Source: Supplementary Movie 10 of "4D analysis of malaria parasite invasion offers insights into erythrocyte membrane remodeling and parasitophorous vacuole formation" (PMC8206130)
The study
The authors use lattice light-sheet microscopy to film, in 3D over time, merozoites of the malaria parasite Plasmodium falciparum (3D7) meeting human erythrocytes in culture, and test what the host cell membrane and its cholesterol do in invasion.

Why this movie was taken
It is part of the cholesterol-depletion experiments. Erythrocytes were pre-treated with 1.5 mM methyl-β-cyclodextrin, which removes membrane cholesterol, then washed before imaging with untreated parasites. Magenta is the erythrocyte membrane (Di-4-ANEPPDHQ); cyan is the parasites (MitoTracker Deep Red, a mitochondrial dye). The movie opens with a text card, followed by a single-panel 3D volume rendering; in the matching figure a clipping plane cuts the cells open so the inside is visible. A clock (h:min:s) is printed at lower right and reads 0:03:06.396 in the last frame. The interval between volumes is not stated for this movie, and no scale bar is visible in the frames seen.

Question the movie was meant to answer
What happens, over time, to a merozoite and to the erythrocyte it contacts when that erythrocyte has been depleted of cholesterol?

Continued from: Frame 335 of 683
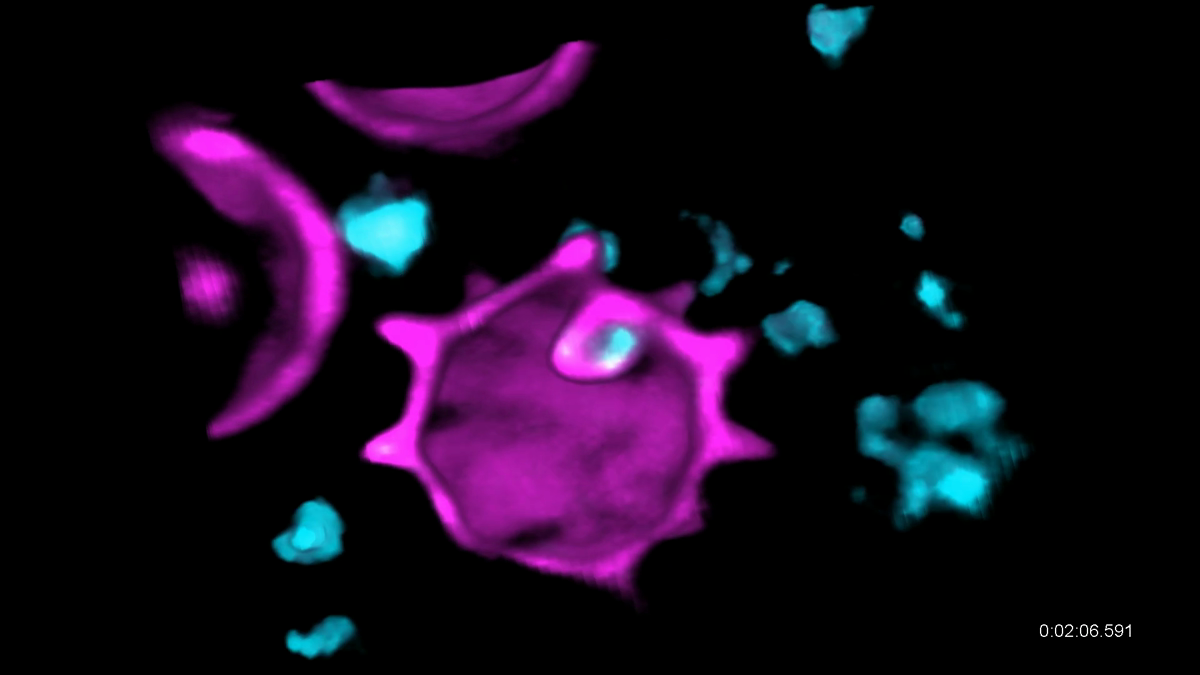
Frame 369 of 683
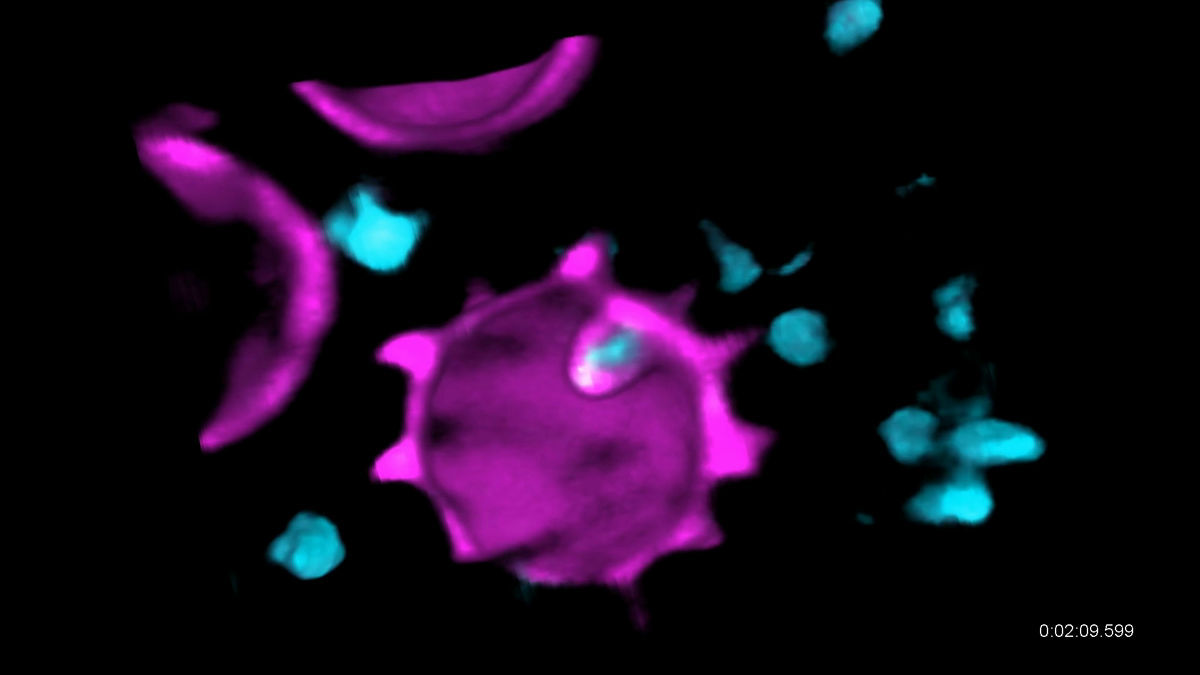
The merozoite is still held inside the echinocyte, shifting back and forth in its pocket rather than leaving. Its MitoTracker signal fills the inner end again by about 128 seconds and overlaps the Di-4-ANEPPDHQ-bright membrane there, then lies closer to the host surface at the end of the interval, with bright membrane left behind it. The continued alternation without any retreat of the compartment supports rocking or turning over the start of ejection. It resembles the spinning that the same study labels in sealed vacuoles of untreated cells, so it does not by itself show a loose or open pocket; the cut crossing the parasite at different depths could also contribute. The printed clock holds at 2:09.6 while new volumes keep arriving, so the later changes cannot be timed.

Bright membrane still joins the compartment to the surface, so sealing remains unresolved; an untreated example also keeps its vacuole against the host edge through crenation. The host keeps its spicules, suggesting that its contracted, crenated state is largely stable. The neighbour stays smooth although a merozoite remains at its edge, with no pocket forming there.

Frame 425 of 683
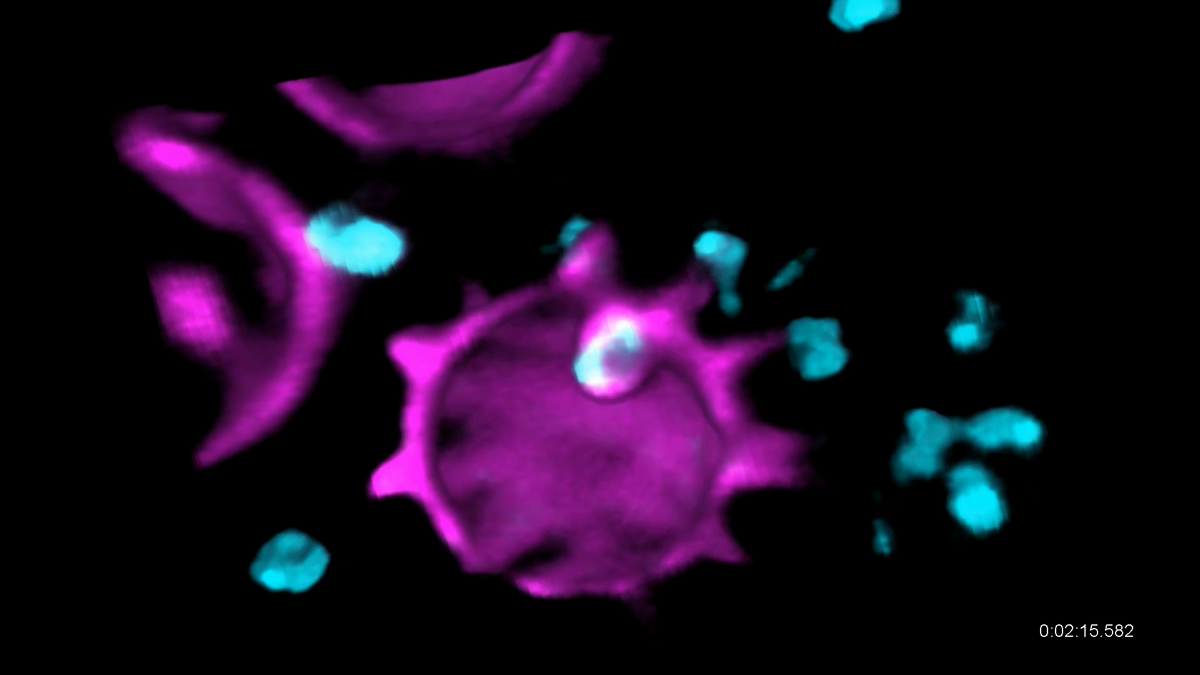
The merozoite remains enclosed in the echinocyte, and ejection has still not begun. Its MitoTracker signal fluctuates within the compartment and ends as a crescent along the inner and surface-facing sides of a rounder profile. That could mean the parasite is turning or curling, as merozoites do inside sealed vacuoles of untreated cells in the same study, but the signal varies so quickly that a different slice through it could look the same. The compartment keeps its place beneath the surface, and Di-4-ANEPPDHQ-bright membrane still joins it to the host edge, so a persistent neck and a sealed, collapsed fold both remain possible.

The host keeps its spicules with no sign of recovery, as expected, because crenation normally lasts 5–10 minutes after invasion [PMC4344246]. Another merozoite stays at the tip of one spicule and shifts outward with it, so it is probably tethered there, but no pocket forms. The neighbour with a merozoite at its edge also stays smooth. About ten new volumes pass in this interval while the printed clock gains only six seconds, so it probably lasts longer than the clock shows, nearer half a minute at the earlier pace.

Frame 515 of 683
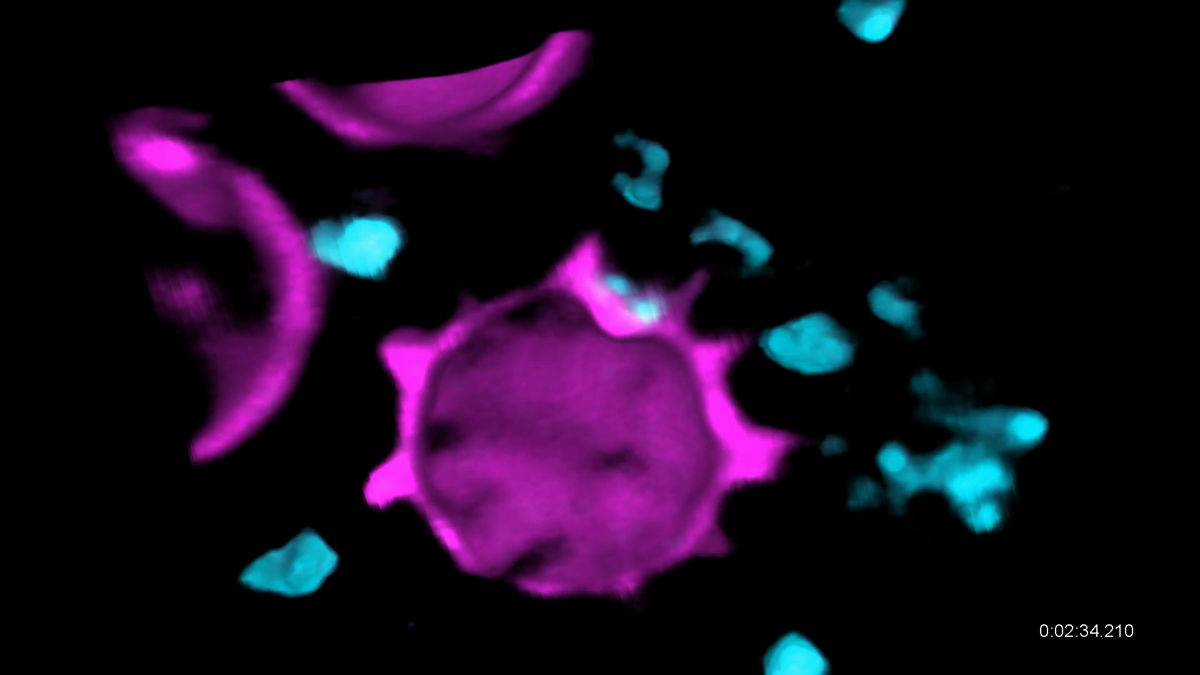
The cholesterol-depleted erythrocyte is now losing its merozoite, which passes outward through the neck of its pocket as the pocket collapses. From about 138 to 141 seconds on the printed clock, MitoTracker signal lies both deep in the compartment and at the neck. By 142 it is pinched like an hourglass between the two, and by 143–144 most of it lies at the surface. The exit then stutters: weaker two-part signal and a smaller compartment return from about 146 to 152 seconds. By 154 the compartment has become a shallow, apparently open Di-4-ANEPPDHQ-bright cup holding the parasite. These steps span about 14 volumes, so they may have taken nearer 40 seconds than the 16 printed.

A parasite straddling the neck means that the pocket was open by then, either because it never sealed or because it reopened. Cholesterol loss may hinder closure, and elastic recoil or tension in the crenated host could push the parasite out; none is measured. In older, trophozoite-stage infections, cholesterol extraction expels parasites within 10 seconds and leaves the host intact [PMC8865471]. The host here also stays intact and spiculated.

The merozoite tethered to the neighbouring spicule trails signal toward the neck, then appears to detach around 153 seconds. Brief overlap makes the two parasites hard to separate, but signal persists at the pocket throughout.

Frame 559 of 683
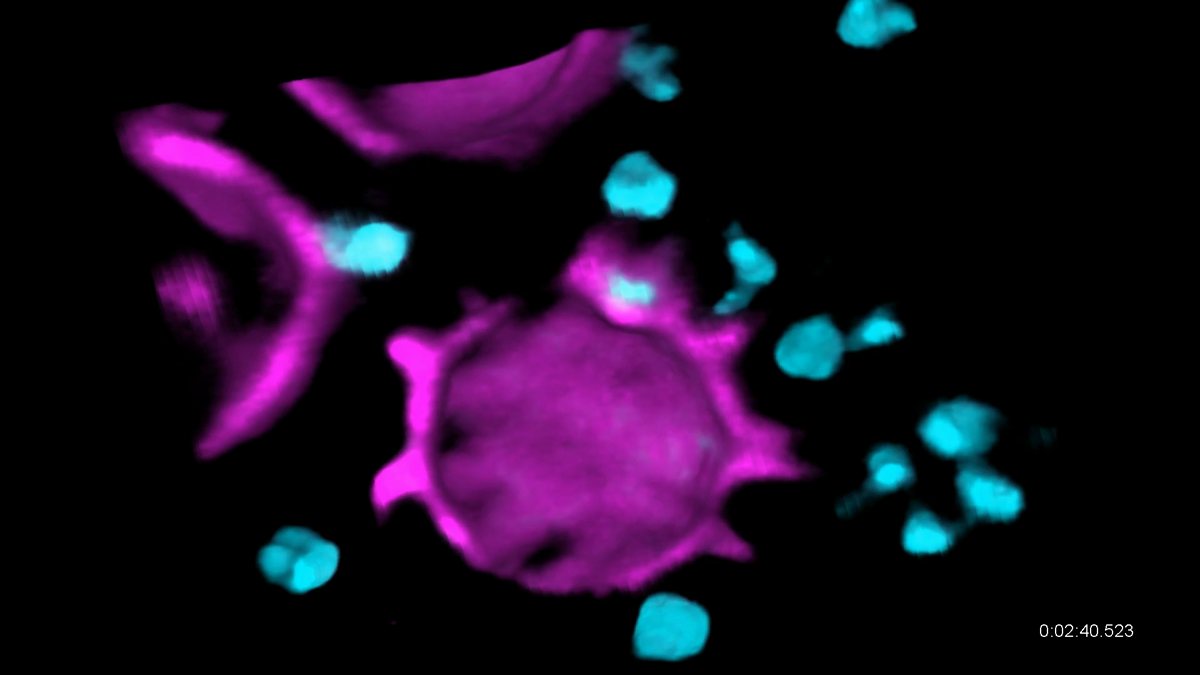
The echinocyte now holds its merozoite at the surface: ejection has carried the parasite out of the cell body but not freed it. Over these eight volumes, six seconds on the printed clock but perhaps about 20 at the earlier pace, its MitoTracker signal moves within the cup, then settles into a compact spot by about 157 seconds, while the dent beneath it becomes shallower. The pocket is therefore probably still turning outward.

By 160 seconds, hazy Di-4-ANEPPDHQ signal also lies on the parasite's outer side, so I was too confident in calling the cup open. It may be resting among cup walls and spicules or still wrapped in a protruding membrane fold; a changing cut could produce the same view. Membrane adhesion or a remnant of the junction might be holding it, but neither is resolved.

The host stays spiculated and the neighbour stays smooth beside its merozoite. A free merozoite hovers just outside the cup without joining it. The remaining cluster shows several distinct bodies but stays grouped.

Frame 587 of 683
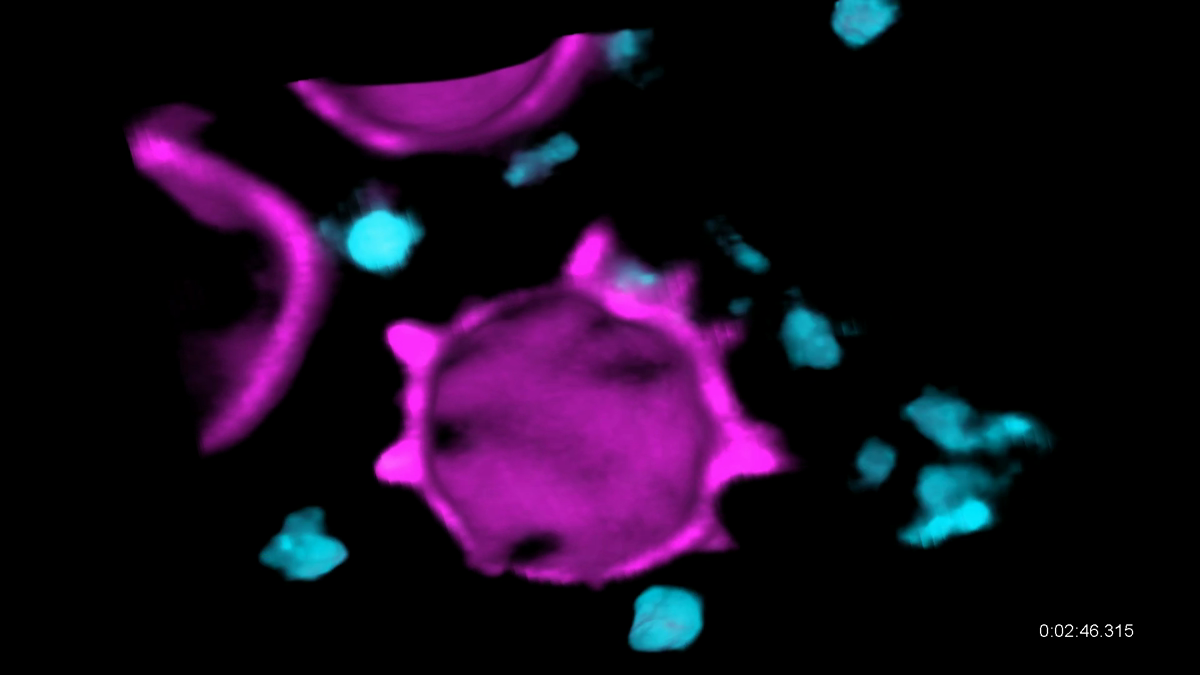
The echinocyte's invasion pocket has almost flattened back into the cell surface, while the merozoite still rests on it. A continuous Di-4-ANEPPDHQ-bright band now runs beneath the parasite, and no compartment remains in the cell body. The hazy membrane on the parasite's outer side persists until about 165 seconds, then gives way by 166 to a shallow saddle between two spicules. That favours a parasite sitting among cup walls and spicules over one fully wrapped in a protruding fold, though a shifted cut could also clear the haze. Its fainter MitoTracker signal probably reflects the same shift rather than lost mitochondrial potential, and residual adhesion may be holding it.

A second merozoite approaches the cup's rim at about 162–163 seconds and separates by 164, apparently heading toward a smooth neighbour. The ejected parasite's signal stays in the cup throughout, so this departure is not its release. The host remains spiculated, so reversing the pocket has not reversed crenation.

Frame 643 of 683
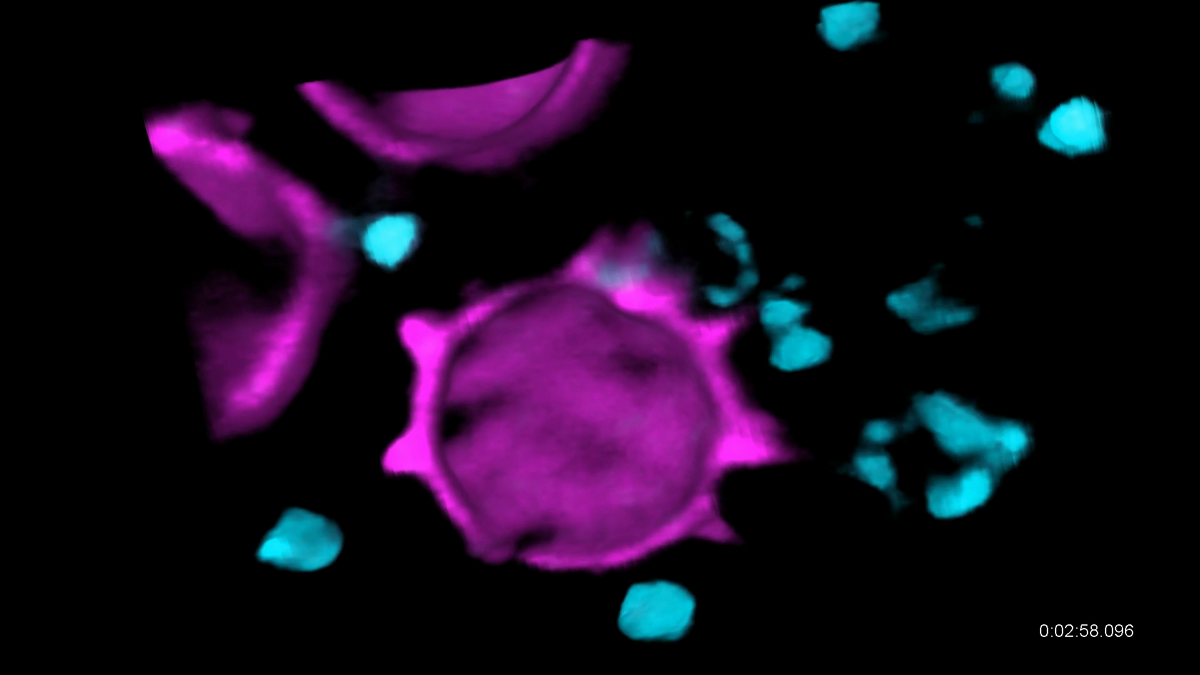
The echinocyte has reached a near-standstill: its pocket stays everted and the ejected merozoite remains held at the surface for another ten volumes, 12 seconds on the printed clock and perhaps nearer half a minute. The parasite's MitoTracker signal nearly fades out, brightens near 172 seconds and weakens again, but keeps its place between the same spicules above a continuous Di-4-ANEPPDHQ-bright band. Since the parasite neither re-enters nor drifts off as free merozoites nearby do, residual adhesion or a junction remnant probably tethers it. Having already spent its invasion secretions, it may be unable to invade again, though this is a guess. Hazy membrane returns on its outer side by 178 seconds, so the earlier clearing was weak evidence against a protruding wrap; that question stays open.

The host keeps its spicules long after the parasite reached the surface, so crenation does not require an internal parasite to persist. This agrees with other work in which merozoites stopped at the surface by a junction-blocking peptide still trigger crenation, probably through what their rhoptries release [PMC4344246]. The neighbours stay smooth. Several bodies still surround the cluster's unlabelled centre, probably attached to residual material.

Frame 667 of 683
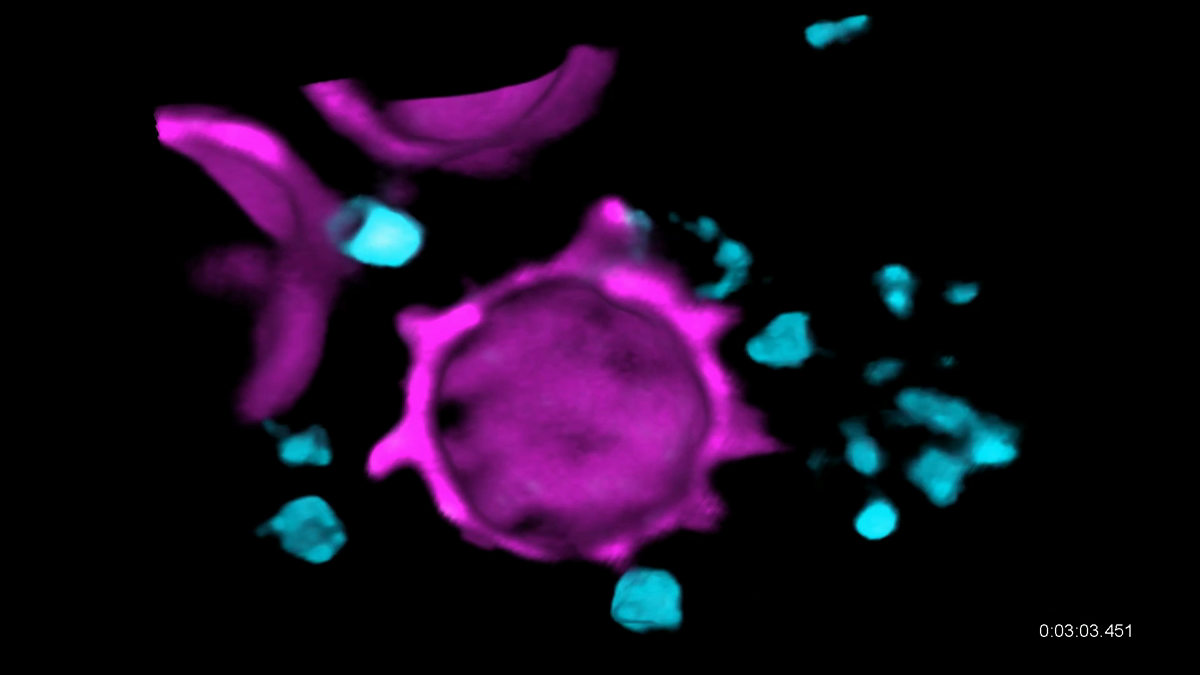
The merozoite probably stays in the everted pocket while the echinocyte keeps its hold on it. Its MitoTracker signal overlaps the cup floor until about 181 seconds on the printed clock and then weakens. A separate small patch lies outside the cup, beside the Di-4-ANEPPDHQ-bright tip of a taller membrane projection. That patch is already visible at about 179–181 seconds while the cup is still bright, and it then lies close to a neighbouring curved merozoite, so it probably belongs to that parasite or to a shred of signal between the two. The fading in the cup is therefore poor evidence that the ejected parasite is moving out along the projection; a shifted cut would explain it. Clean release is not shown.

The host membrane stays continuous beneath the former pocket and the spicules persist, so the cell neither reseals around the parasite nor recovers its shape. The smooth neighbour's merozoite overlaps its membrane edge more in the last volume, but other features change in the same step and no pocket indicates entry. A bright body beside the cluster at 183.5 seconds cannot yet be called a departure.

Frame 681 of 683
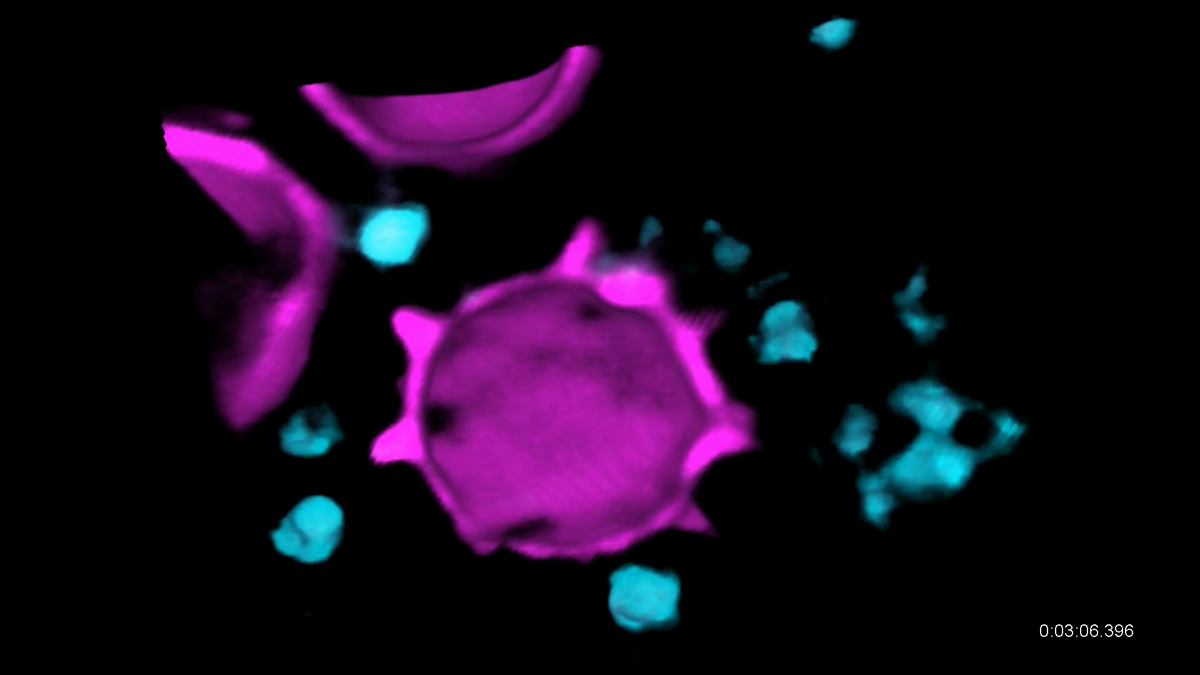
The echinocyte ends the movie still crenated, with its invasion pocket everted and the merozoite not shown to be cleanly released. Faint MitoTracker signal lies in the cup again from about 184 seconds, above the Di-4-ANEPPDHQ-bright band, while a separate faint patch stays outside. The return of the cup signal within one volume supports a shifted cut as the cause of its earlier fading. The same shift explains why the neighbour's merozoite now sits just off its smooth membrane, joined only by faint signal, and why the body beside the cluster is not a clear departure.

Overall, this cholesterol-depleted erythrocyte was deformed by a parasite, let it in, crenated and then released it outward through the pocket's neck. The printed clock puts about a minute between the compartment rounding up and the outward movement, but it slows and stalls in between; about 39 volumes pass, close to two minutes at the earlier pace. This fits depletion sparing entry but impairing vacuole closure or retention. The same study's untreated cells, in contrast, keep their merozoites inside while they crenate. Whether the neck never closed or reopened cannot be resolved.

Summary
A *Plasmodium falciparum* merozoite normally deforms an erythrocyte, drives itself in and wraps host membrane around itself as a vacuole that must seal and detach. Here a merozoite first wrapped the shoulder of a cholesterol-depleted cell at about 49–52 seconds, and the membrane recoiled by 56. Entry followed: a shallow Di-4-ANEPPDHQ-bright cup at 59–64 seconds became a deep pocket by 67 and a rounded compartment holding MitoTracker signal by 78. Bright membrane kept linking this compartment to the surface.

The host became angular by 96 seconds and a spiculated echinocyte by 113, while the visible parts of its neighbours stayed smooth. The parasite's signal then moved to and fro in its compartment, resembling the spinning seen in sealed vacuoles of untreated cells, although changing cut planes may explain some of this.

From about 138 to 154 seconds on the printed clock, the parasite passed out through the pocket's neck, with one partial return, as the compartment collapsed into a cup. The pocket then nearly flattened. Parasite signal remained at the site, with fluctuations, until the end, and the host stayed crenated. After about 2:00 the printed clock slows and even stops while new volumes keep coming, so later intervals are probably longer than printed, about 2.8 seconds per volume if the earlier pace held.

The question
The movie partly answers the question. It shows that a cholesterol-depleted erythrocyte can be deformed by a merozoite (frames 161–173), internalise it (around frame 219), crenate (frames 253–297), hold it beneath its surface (to frame 425), then lose it outward through the neck (frames 437–515). Frames 559–681 show the parasite at the surface of a persistent echinocyte, without demonstrated clean release.

This fits depletion sparing entry but impairing vacuole closure or retention. Signal straddling the neck shows that the pocket was open during exit, but not whether it had ever sealed. In the same study's untreated cells, vacuoles stay inside through crenation. With one ejection filmed, the movie cannot show that cholesterol loss caused it.

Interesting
1. Crenation outlasts internalisation: spicules persist for at least 30 printed seconds (30 volumes) after the parasite reaches the surface. I am confident of the persistence. It fits other work, where crenation lasts 5–10 minutes and is triggered even by merozoites blocked at the surface [PMC4344246], so rhoptry secretion may set it off. Calcium and volume imaging with a rhoptry marker could test this.

2. The host contracts before ejection: about 26 volumes separate full spiculation from the first signal at the neck, 25 seconds by the printed clock but perhaps over a minute. Crenation might add tension that opens a weak neck, or simply coincide. Confidence is low, since untreated cells crenate without losing their parasites. Preventing crenation osmotically or by ion-channel block, then measuring ejection across many depleted cells, would help.

3. The parasite stays at the ejection site, above a Di-4-ANEPPDHQ-bright patch that remains to the end. Junction remnants may tether it, and the patch may be folded membrane or inserted parasite lipid. I am moderately confident of retention, less so of its basis. Tagged RON and AMA1 proteins, a rhoptry lipid probe and correlative electron microscopy could distinguish these.

